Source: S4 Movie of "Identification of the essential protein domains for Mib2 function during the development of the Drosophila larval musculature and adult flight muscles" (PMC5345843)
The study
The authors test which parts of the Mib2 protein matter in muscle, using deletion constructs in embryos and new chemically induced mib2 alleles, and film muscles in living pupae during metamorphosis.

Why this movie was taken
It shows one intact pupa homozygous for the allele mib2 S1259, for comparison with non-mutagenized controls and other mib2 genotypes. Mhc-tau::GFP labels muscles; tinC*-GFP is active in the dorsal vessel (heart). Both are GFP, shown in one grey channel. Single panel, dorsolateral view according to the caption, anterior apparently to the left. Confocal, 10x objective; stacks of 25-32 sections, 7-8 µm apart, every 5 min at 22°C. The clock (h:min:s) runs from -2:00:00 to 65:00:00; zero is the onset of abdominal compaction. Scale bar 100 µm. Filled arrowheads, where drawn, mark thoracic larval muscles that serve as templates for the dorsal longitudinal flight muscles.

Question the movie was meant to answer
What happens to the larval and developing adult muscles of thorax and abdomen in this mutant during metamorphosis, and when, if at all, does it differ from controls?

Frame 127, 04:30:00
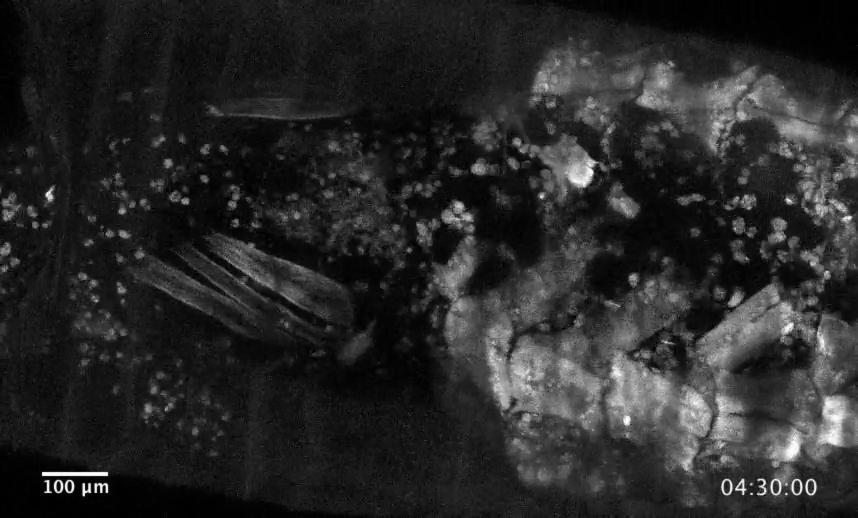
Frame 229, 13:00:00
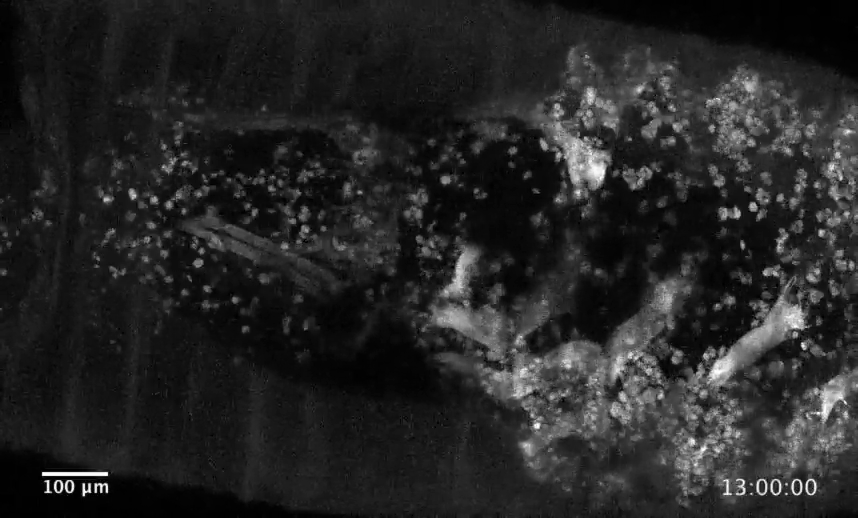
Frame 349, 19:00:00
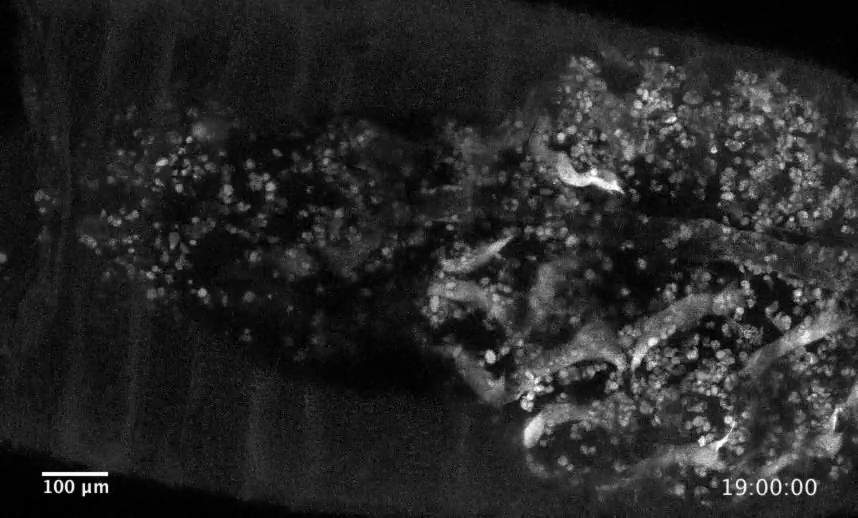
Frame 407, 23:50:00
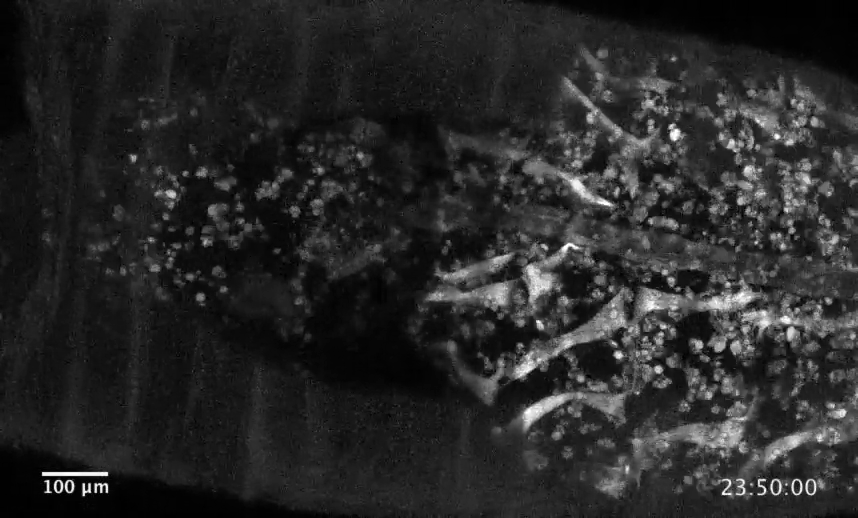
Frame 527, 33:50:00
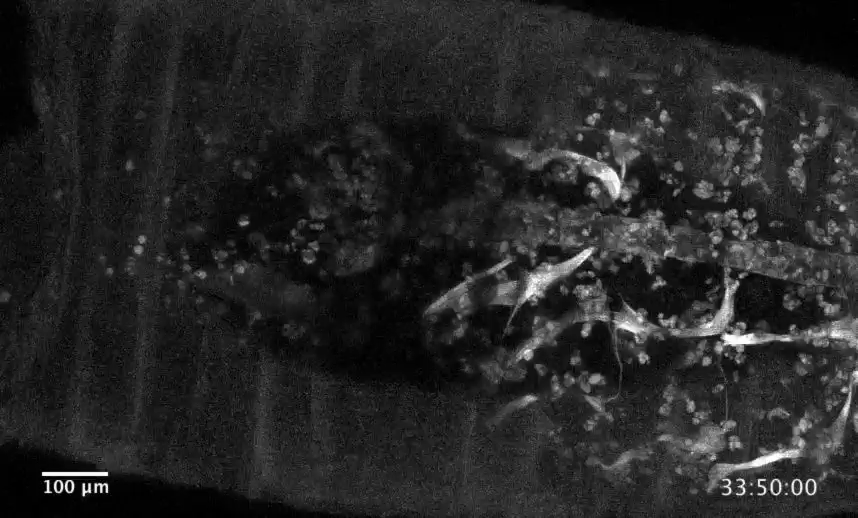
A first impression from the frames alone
Last templates collapse abruptly, and the remnant stays near the rear of the fibre's former line. Seen: two straight strands cross the thorax at 14:20. At 16:30 only a rounded body is left, and the notes place the shortening within about 40 min. The remnant lies on the line of the former fibre, roughly in its rear third, and a round body is still there at 19:20. Inference: the front end or front part let go first and the fibre recoiled toward a rear attachment that held. That would be a mechanical failure rather than slow histolysis or reporter fading. The later persistence in place suggests a tethered remnant, not free debris.

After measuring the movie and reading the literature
Mutant flight-muscle template breaks, rear half balls up
In one mutant pupa the last flight-muscle template on the near side appears to break near its middle within about 20-30 minutes, the front half turning into clumps and the rear half into a ball, whereas on the other side of the same animal the leftover piece ends up near the front.

Dorsal longitudinal flight muscles are built on larval fibres that survive metamorphosis as templates. In mib2 S1259 pupae the templates are lost; the question was how the last ones go. The tests that would settle mechanism (z-stacks, attachment, death and blood-cell markers) are not available, so what follows is geometry only.

The event is real at this one site. Two strands, probably one template already split, span about 250 µm at 14:30. At 14:50 the front half is a chain of bright clumps and the rear half a smooth spindle; by 15:40 the rear piece is a ball about 50 µm across. No repeated or jumped frames fall there.

The proposed mechanism, front released and fibre recoiling to a rear anchor that held, is not supported. The rear end itself pulls in by 25-34 px (about 40-50 µm; the baseline is jittery), while the remnant's front edge stays at 130-139 px. From 14:30 to 15:10 total signal is nearly constant, and front signal falls only from 47 to 40, with clumps still there. The remnant therefore looks like a shortened rear piece. Its stillness until about 18:50 does not prove a tether; it lies short of its old rear end and later merges with tissue.

Counts also speak against a held rear attachment. On the far side the template shortens from the rear forwards over about an hour, leaving its remnant near the front. In S3 (S1456) one template shrinks to a front wedge, and the other breaks into a front blob and rear clumps. A rear-only remnant thus occurs in 1 of 4 readable templates, and an apparent internal break in 2 of 4. S5 was unreadable. Both controls keep templates that compact over hours and lengthen again.

I infer abrupt structural failure of a degenerating fibre, with cause untested: death may weaken the fibre or detachment may trigger death. Against this reading, the intensity gap was already present at 14:20, when the strands looked whole, and blood cells lying over the front half could mimic its break-up. Rising tension at this stage in wild type (PMC6453563) could contribute.

The paper already states that these muscles round up and disappear, with timing; Fig 7 skips the event. The nearest outside result is muscle spheroids after AMPKα loss, with sarcolytes in doomed muscles (PMC4855724). What remains new is the within-fibre break and the opposite outcome on the two sides, the latter from one pupa: a modest refinement.

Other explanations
1. First reader's model, front end detaches and the fibre recoils to a rear attachment that held: about 10%. For: sole smooth remnant in the rear third, abrupt, still for about 4 h. Against: the rear end retracts; front signal stays in front; a rear-only remnant in 1 of 4 readable templates.
2. Programmed death or histolysis with phagocyte attack, shortening secondary: about 45%; overlaps the best explanation as its possible cause. For: apoptosis and detachment in mib2 null embryos; clumps like tau-GFP sarcolytes (PMC4855724). Against: smooth rear half; no death marker.
3. Clumps are only overlying haemocytes and the front half dimmed or left unseen: about 20%. For: bright cells crowd the site throughout. Against: the clumps appear in one line along the fibre at the moment of collapse. Not separable in this projection.
4. Early normal compaction alone: under 10%. Controls shorten over hours, keep both ends in line and lengthen again, 2 of 2 control movies.
5. Focus shift, fading, spliced frames or unrelated debris: under 5%.
Percentages overlap for 2 and 3 and do not sum to 100.

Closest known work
- PMC5345843 (source, opened): the nearest; reports rounding, loss and timing in this very genotype. Left as new: only the break geometry, which end moves, and the left-right difference, from one pupa.
- PMC4855724 (opened), nearest outside paper: AMPKα-silenced persistent abdominal muscles round into floating 'muscle spheroids' without sarcolytes; normal doomed muscles shatter into sarcolytes. Differs: abdominal muscles, rounding over hours; here ball and clumps seem to come from one fibre.
- PMC3759402 (opened): Rab11 hypomorph DLMs form a compact mass in one half of the thorax; fibres sometimes disconnected at both ends. Fixed tissue.
- PMC6453563 (opened): tension builds at 18-22 h APF in wild type; talin knockdown ruptures attachments in adults.
- PMC12045603 and PMC4095857: abstracts only, muscle retraction or detachment.

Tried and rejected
- Frozen or spliced frames as the source of abruptness: rejected.
- Whole-fibre recoil: disfavoured by segment signal and kymograph.
- Rear tether: rear edge retracts 40-50 µm; the later stillness cannot tell a tether from a lodged ball, and by frames 365-375 it merges with tissue.
- Remnant as an early DVM: the DVM blob appears separately near (270, 295) while the ball is still visible.
- Automatic extents in S1 and S3 were too noisy; only the kymograph pictures were used.
- S5: template shortens and dims at frames 401-465, round bodies appear later elsewhere; not linked.
- Not run: separating smooth fibre signal from clumps in the front half. The cross-strip median in a check did not separate them until 15:20.

